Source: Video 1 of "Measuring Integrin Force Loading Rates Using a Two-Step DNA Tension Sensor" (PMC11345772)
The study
The authors build a DNA probe carrying an integrin ligand (cRGD) that changes fluorescence at two force thresholds: a hairpin opens above 4.7 pN and a duplex shears irreversibly above 47 pN. They image it at single-molecule level under living NIH-3T3 fibroblasts to study how integrins load force.

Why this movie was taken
It maps shearing events detected in one cell (cell #1). Cells were seeded on the probe surface for 25 min before imaging. The grey image is reflection interference contrast microscopy (RICM), showing the cell-substrate contact without a label. Red circles are overlaid by analysis software at detected closed-opened-sheared events; the fluorescence itself is not shown. Labels give the frame number and "Count", apparently the running number of events. Axes appear to be pixels. Imaging was at 0.1 Hz (one image per 10 s) for about 100 min; no clock or scale bar is printed. The black margins are not explained. The XML text attached to this file discusses Video 3, but file order and content fit Video 1.

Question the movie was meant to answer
Where, relative to the cell, and when are probe shearing events detected?

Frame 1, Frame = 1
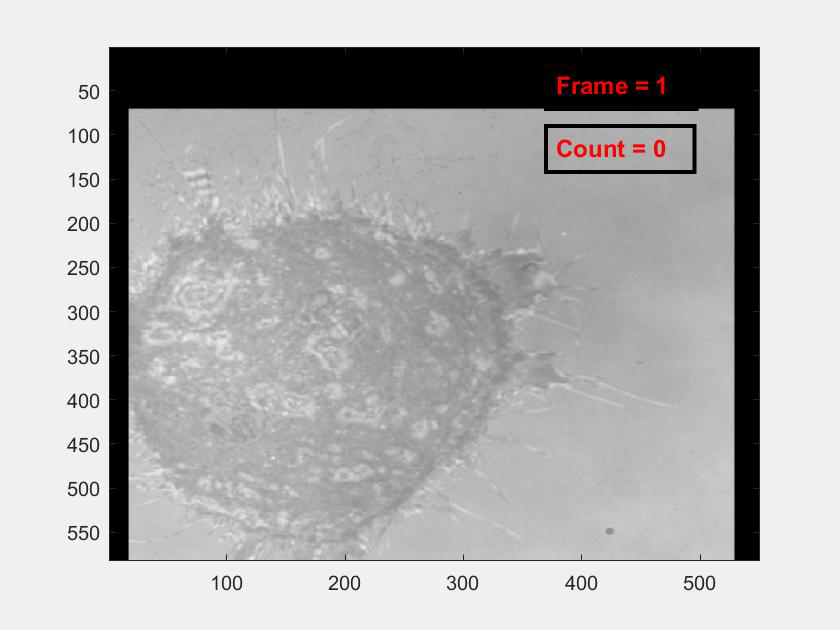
This NIH-3T3 fibroblast is pulling itself flat onto a surface whose adhesive ligand, cRGD, is held by DNA force probes. Integrins in its ventral membrane bind cRGD outside and, through adaptors such as talin, couple to actin inside; actin flow and myosin contraction then load each bond. In a probe, the hairpin should open above 4.7 pN, and only an integrin that keeps hold while force climbs past 47 pN should shear the duplex, irreversibly. The experiment asks where under the cell, and when, single integrins complete that closed-opened-sheared sequence.

About 25 min after seeding, the cell has already spread into a broad, rounded footprint. In RICM, close contact reads dark, so the ventral membrane lies near the substrate over most of this area, while brighter patches and rings probably mark places where it arches away. Thin processes fringe the edge, either filopodia or retraction fibres, which one frame cannot separate. On one flank, two small sheet-like protrusions with long fibres at their tips break the round outline, perhaps early polarization. The count is zero, so no complete shearing sequence has been registered yet; that does not mean integrins are unloaded, since hairpin opening alone is not marked here and earlier shearing would be missed.

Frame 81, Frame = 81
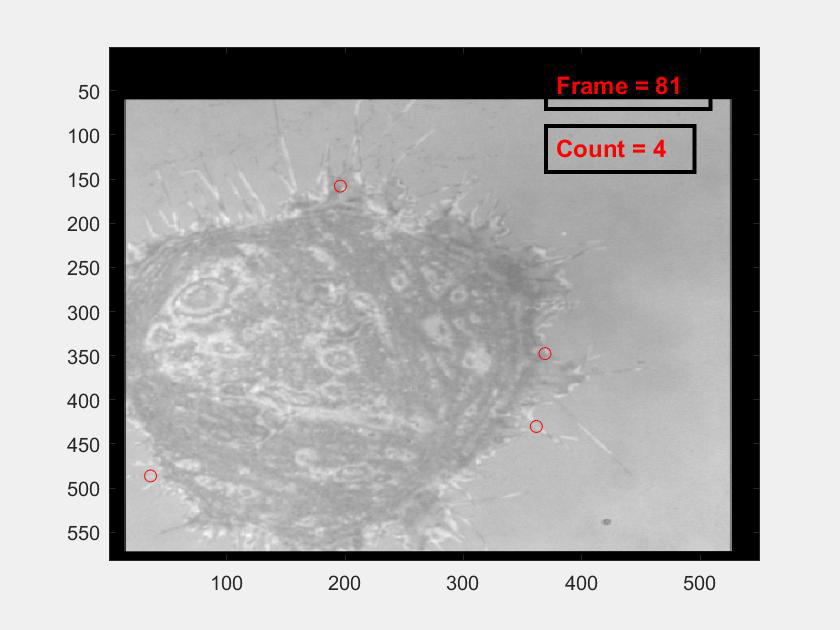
The fibroblast has begun shearing single probes, and all four detected events lie at or just beyond its periphery, none under the interior. Over roughly 13 minutes they appear one by one: first among the thin processes at the upper margin, then on the lower-left fringe, then two on the protrusive flank. The first mark lay ahead of the main edge, which has since advanced to it.

On that flank the cell spreads outward, filling much of the gap between its two sheets. The lower sheet's front brightens twice, probably as it lifts or ruffles, then darkens as close contact returns. One long fibre is wavy, then straight, suggesting that it comes under tension.

Peripheral shearing fits young adhesions gripping cRGD where retrograde actin flow pulls on integrins; in other fibroblasts, traction also concentrates near edges. Four events are too few to exclude interior shearing, and without the adhesion and actin signals this mechanism remains inferred.

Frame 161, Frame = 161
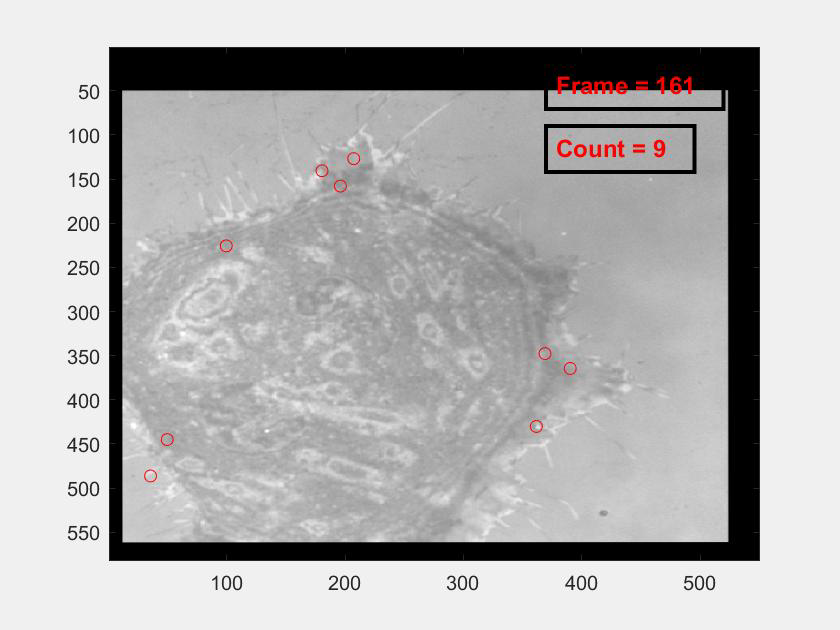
The fibroblast is changing from a rounded spread shape to an angular one, and shearing follows its margin. Five more events over about 13 minutes bring the total to nine, a rate close to the last interval's. The order is the flank protrusion, the upper fringe, the upper-left margin, the lower-left edge, then the front of the upper protrusion.

The upper margin pushes past its first mark into a pointed protrusion, where three events now cluster, while the flank protrusion lengthens beyond its newest mark. Between these corners the edge straightens, and curved bands running parallel to it become clearer. They may be contractile actin arcs or membrane folds; RICM cannot tell which. A plausible reading is that new adhesions anchor the corners while contraction tightens the edge between them, concentrating load on fewer integrins.

The lower-left edge barely advances, yet it also shears a probe, so protrusion is not required. The upper-left event lies slightly inside the edge, but the deeper interior has none despite extensive close contact, so close contact alone does not predict shearing.

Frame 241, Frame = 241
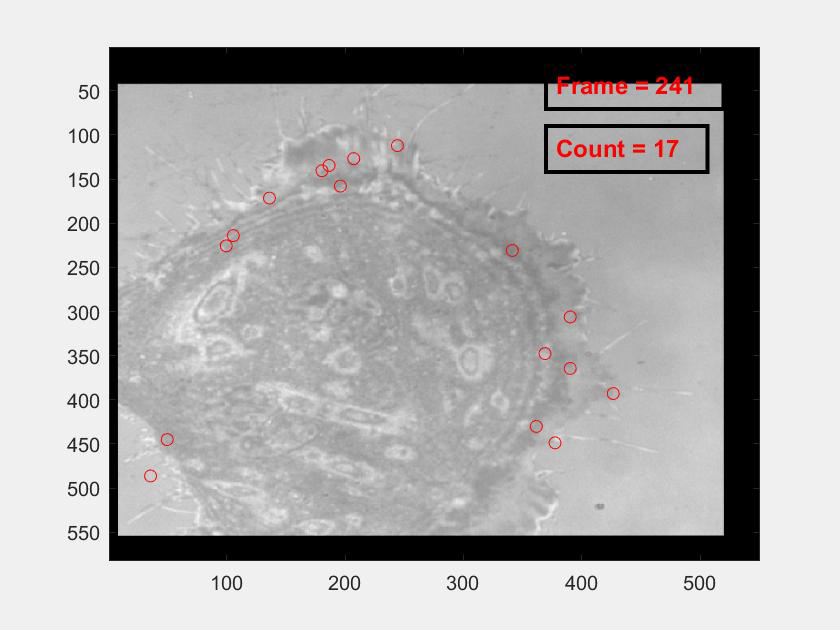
The fibroblast keeps shearing probes around its margin, with eight events in about 13 minutes against five before, bringing the total to 17. More adhesions pulling hard could explain the rise, but the counts are too small to establish it. New events appear along the upper-right and upper-left margins, the upper protrusion, the flank tip and its lower side, and the recess between the flank sheets, but still none in the deep interior.

The upper protrusion broadens into a sheet, and the upper flank sheet spreads downward into the recess. Below the flank corner the cell also pushes out a broad sheet with a bright, probably lifted or ruffling front; it advances for about ten minutes without a detected event under it. The flank corner instead sharpens, shears a probe near its tip, then narrows and loses reach, leaving long fibres, probably retraction fibres. The flank is thus rounding again, partly reversing the angular shape I described.

Shearing therefore accompanies both spreading and stalling edges, and a fast-spreading sheet can go without it, as expected if integrins are loaded by actin flow and contraction rather than by advance itself. Marks persist, so older ones now beneath the spreading sheet need not mean shearing there now.

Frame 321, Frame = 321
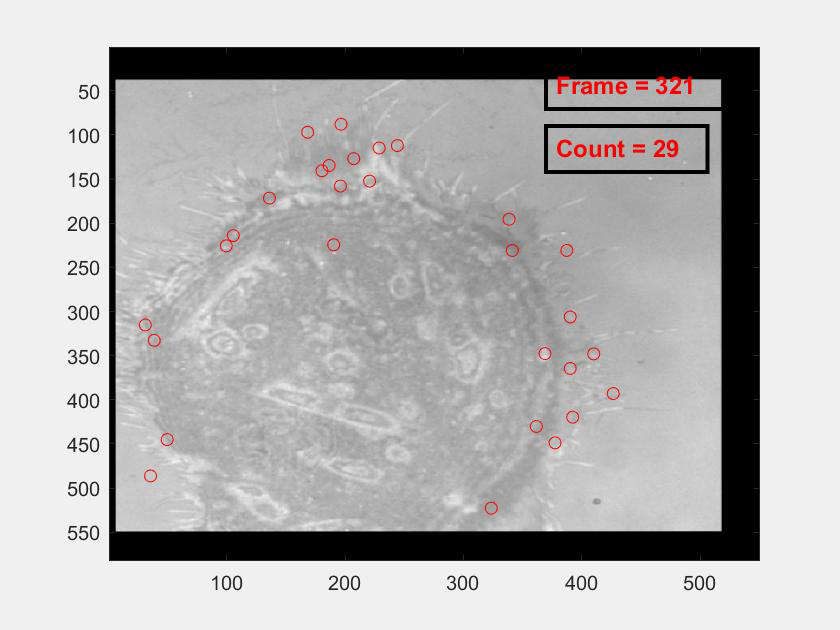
The fibroblast is now drawing in its margin, and shearing continues while it does: twelve events in about 13 minutes bring the total to 29. Interval counts of 4, 5, 8 and 12 strengthen the case for a rising rate, although numbers remain small. Five of the twelve fall within about a minute and a half near mid-interval, at the left edge, the flank, two upper margins and the interior. A brief cell-wide rise in contraction could do this, but so could chance.

That cluster coincides with the left edge, previously beyond the field, pulling into view and leaving dense, straight fibres; two probes shear along it. The flank sheets also withdraw, with new events among the remaining thin processes, and the lower sheet fades back after one probe shears near its base. The upper protrusion first lengthens, then narrows and largely collapses, having sheared probes near its front, including one as it narrowed. Probably myosin contraction is outpacing protrusion, loading integrins that still hold the shrinking edge and its retraction fibres. Many older marks now lie outside the cell, recording former contacts.

One event appears well inside the upper margin, the first clear interior one, so shearing is strongly peripheral but not exclusively so. RICM cannot show whether an adhesion or actin bundle lies there.

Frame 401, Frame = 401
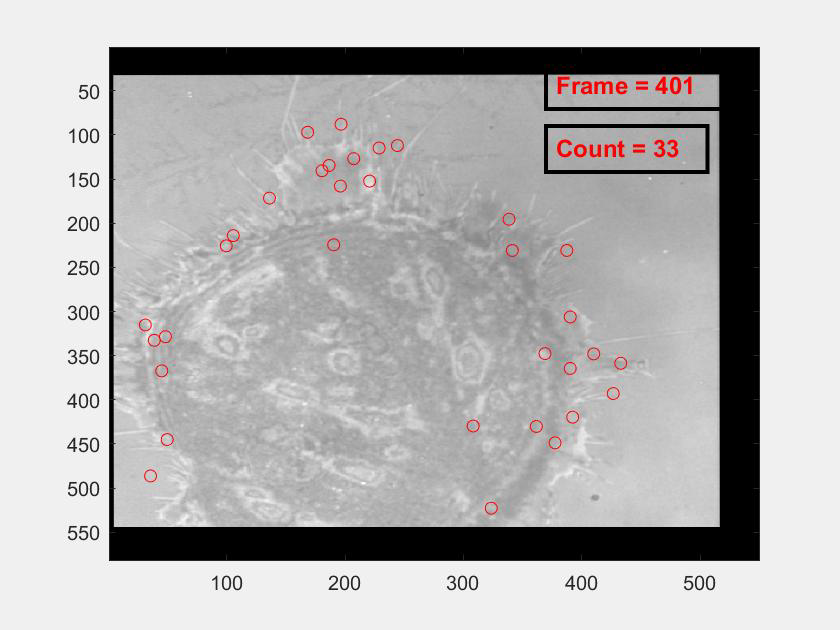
The fibroblast shears fewer probes while its body keeps drawing inward. Only four events are detected in about 13 minutes, bringing the total to 33; all four fall within about two and a half minutes mid-interval, with more than five minutes of silence on either side. Shearing is therefore episodic here, and the steady rise I suggested earlier has not continued.

Two events lie along the left edge, which retracts slightly, and one among the flank's outer processes. The fourth is well inside the flank, the second clear interior event, so some integrins away from the rim also reach 47 pN.

The upper body edge recedes early, with its parallel bands, leaving fibres outside. At the upper-right margin a small sheet spreads and darkens in close contact for several minutes, then shrinks, without a detected event, so close contact at a moving edge is not enough. Late on, thin bright veils spread between the upper fibres and short processes extend from the flank, suggesting renewed protrusion. Their brightness may mean loose contact, so they may have few loaded adhesions yet. Fewer intact probes or available dyes could also lower detection; without fluorescence, these cannot be separated from reduced pulling.

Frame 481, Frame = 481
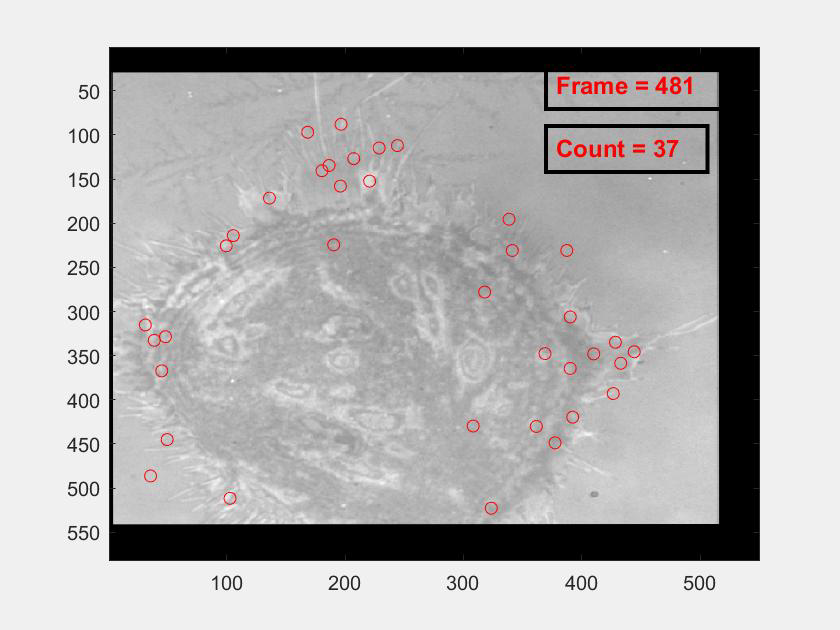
The fibroblast re-forms its flank corner while other margins draw in. Shearing stays slow: four events in about 13 minutes bring the total to 37, beginning only after a further pause of about four minutes, so the silence lasted about ten minutes in all.

The flank, rounded earlier, pushes out again into a pointed wedge, with a long straight fibre beyond it. One probe shears near its tip as it advances, consistent with new adhesions bearing load. The wedge reaches farthest about ten minutes into the interval; another probe, farther out, shears a minute or two later as the tip begins to draw back, while the base darkens in closer contact. Pulling on a stalled tip may have loaded that bond. On the lower-left margin a veil briefly spreads, then the body edge peels back within about two minutes into a fan of fibres, and a probe shears there as the edge passes.

The upper veils first widen into a sheet among the old marks, then shrink back to fibres without a detected event, so the renewed protrusion I suggested there did not last, perhaps because it adhered poorly. A further event lies well inside the upper-right margin, another exception to strict edge shearing. Bright bands inside the upper-left edge lengthen parallel to it, probably membrane buckling or arching as the cortex contracts.

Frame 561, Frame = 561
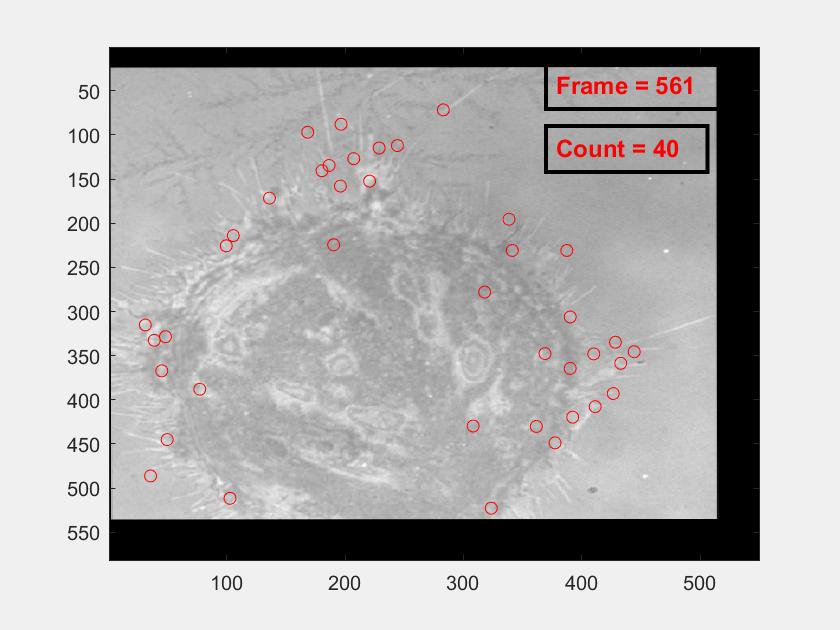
The fibroblast is drawing in again on both flanks, and its detected shearing comes in a brief burst followed by silence. Three events within less than two minutes bring the total to 40, then none is registered for nearly nine, although the cell remains fringed with taut-looking fibres.

The burst spans widely separated sites: far beyond the upper margin, among the processes below the flank tip, and a short way inside the left edge. The distant mark lies on the line of a long thin process that reaches it at about the time of the event and later runs straight through and past it. This suggests that a thin process can bear high force far from the body, although a chance detection there cannot be excluded. A cell-wide rise in contraction could load all three sites, but with so few events coincidence is equally plausible.

The flank wedge blunts and leaves straight fibres, so its re-formed corner did not hold. A bright veil spreads at the upper margin and partly collapses without a detected event, again consistent with poor adhesion. Continued retraction without new marks suggests that adhesions may release before any integrin reaches 47 pN, although depleted probes or reduced detection remain possible.

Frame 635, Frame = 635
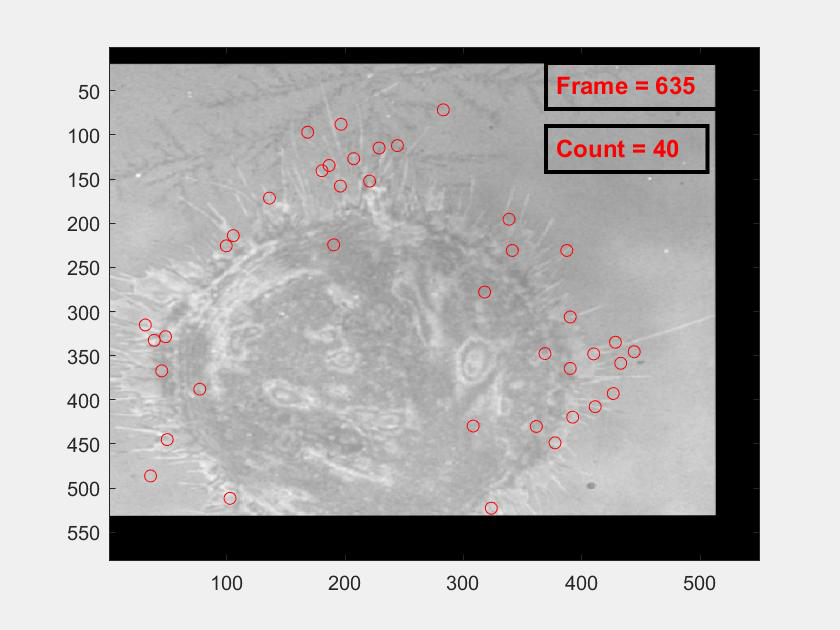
The fibroblast keeps reworking its margin, yet no integrin is detected shearing a probe: the count stays at 40, extending the silence to about 21 minutes. The cell has neither detached nor stopped moving. Close contact persists under much of the body, and late on, bright veils spread between fibres along the left and upper-left edges. The left one thins back into long, straight processes within about two minutes, repeating the poorly adhering protrusion I inferred earlier. The upper-left one is still spread at the end, so the cell is still trying to extend there, although its brightness suggests loose contact. Curved bands inside the left margin become more distinct, probably contractile arcs or folds. The bright patches inside the cell persist rather than darken, so the membrane there probably stays arched away from the substrate.

Interval counts of 4, 5, 8, 12, 4, 4, 3 and now 0 describe a rise and decline, with most events peripheral. Integrins may now release, or share load, below 47 pN. However, cumulative photobleaching or probe loss could equally silence detection, so the decline cannot be read as falling cell force from these frames alone.

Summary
Integrins under this fibroblast bind cRGD and probably load it through actin flow and myosin contraction. A probe shears only if an integrin holds on past 47 pN. Times are from the start of imaging, about 25 min after seeding.

The cell began broadly spread and rounded. By about 27 min it had pushed out an upper protrusion and a flank corner and sheared nine probes, mostly near these sites. Shearing then quickened, with 20 events from 27 to 53 min, while the margin first extended, including a broad lower flank sheet, and then drew inward, leaving straight fibres. Five of these events fell within about a minute and a half near 47 min, as the left edge retracted into view. From 53 to 80 min only eight probes sheared, with one silence of about ten minutes, although the flank re-formed a wedge. Three more events within two minutes brought the total to 40 by about 85 min. None followed through 106 min, although the margin kept moving and close contact persisted.

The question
Partly answered. Detected shearing is strongly peripheral: marks ring the cell in frames 161, 321 and 635, clustering at the upper protrusion and flank, and only about three of 40 lie clearly inside. In another cell type on similar strong probes, rupture was also confined to the cell boundary during the first hour (PMC5109487). Many marks outside the final footprint record contacts since withdrawn. Events are fastest between frames 241 and 321 (40-53 min, 12 events), then sparse and in short bursts, with none after about 85 min. They accompany both advancing and retracting edges, while some spreading sheets shear nothing detected.

This is one cell with few events, its lower side is cropped, and detection requires the full closed-opened-sheared sequence. Without fluorescence, weaker pulling cannot be separated from bleaching or used-up probes, and loading rate cannot be read.

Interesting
Shearing also occurred among thin processes, once far beyond the upper margin, on the line of a long process that reached the mark at about that time. Retraction fibres or filopodia may carry single-integrin forces above 47 pN. I am moderately confident for these events, but less for the distant one: in a companion movie of another cell, one of nine marks lies on bare surface with no visible process reaching it, so false detections are possible. Imaging membrane, talin and probe together would test this.

Bright veils repeatedly spread between fibres, and most collapsed, the later upper and left ones without detected shearing; one at the upper left was still spread at the end. They may be lamellipodia that fail to adhere. Confidence is low, because detection may have been failing by then. Paxillin imaging on fresh probe areas would help, as would raising cRGD density.

Curved bands ran parallel to the margin, and bright interior patches persisted or lengthened as the edge withdrew. The bands may be actin arcs, and the patches arched membrane shaped by contraction. Their presence is clear, but their identity is uncertain. F-actin and myosin labels, with blebbistatin and washout, would separate arcs from folds and test whether contraction drives the shearing.

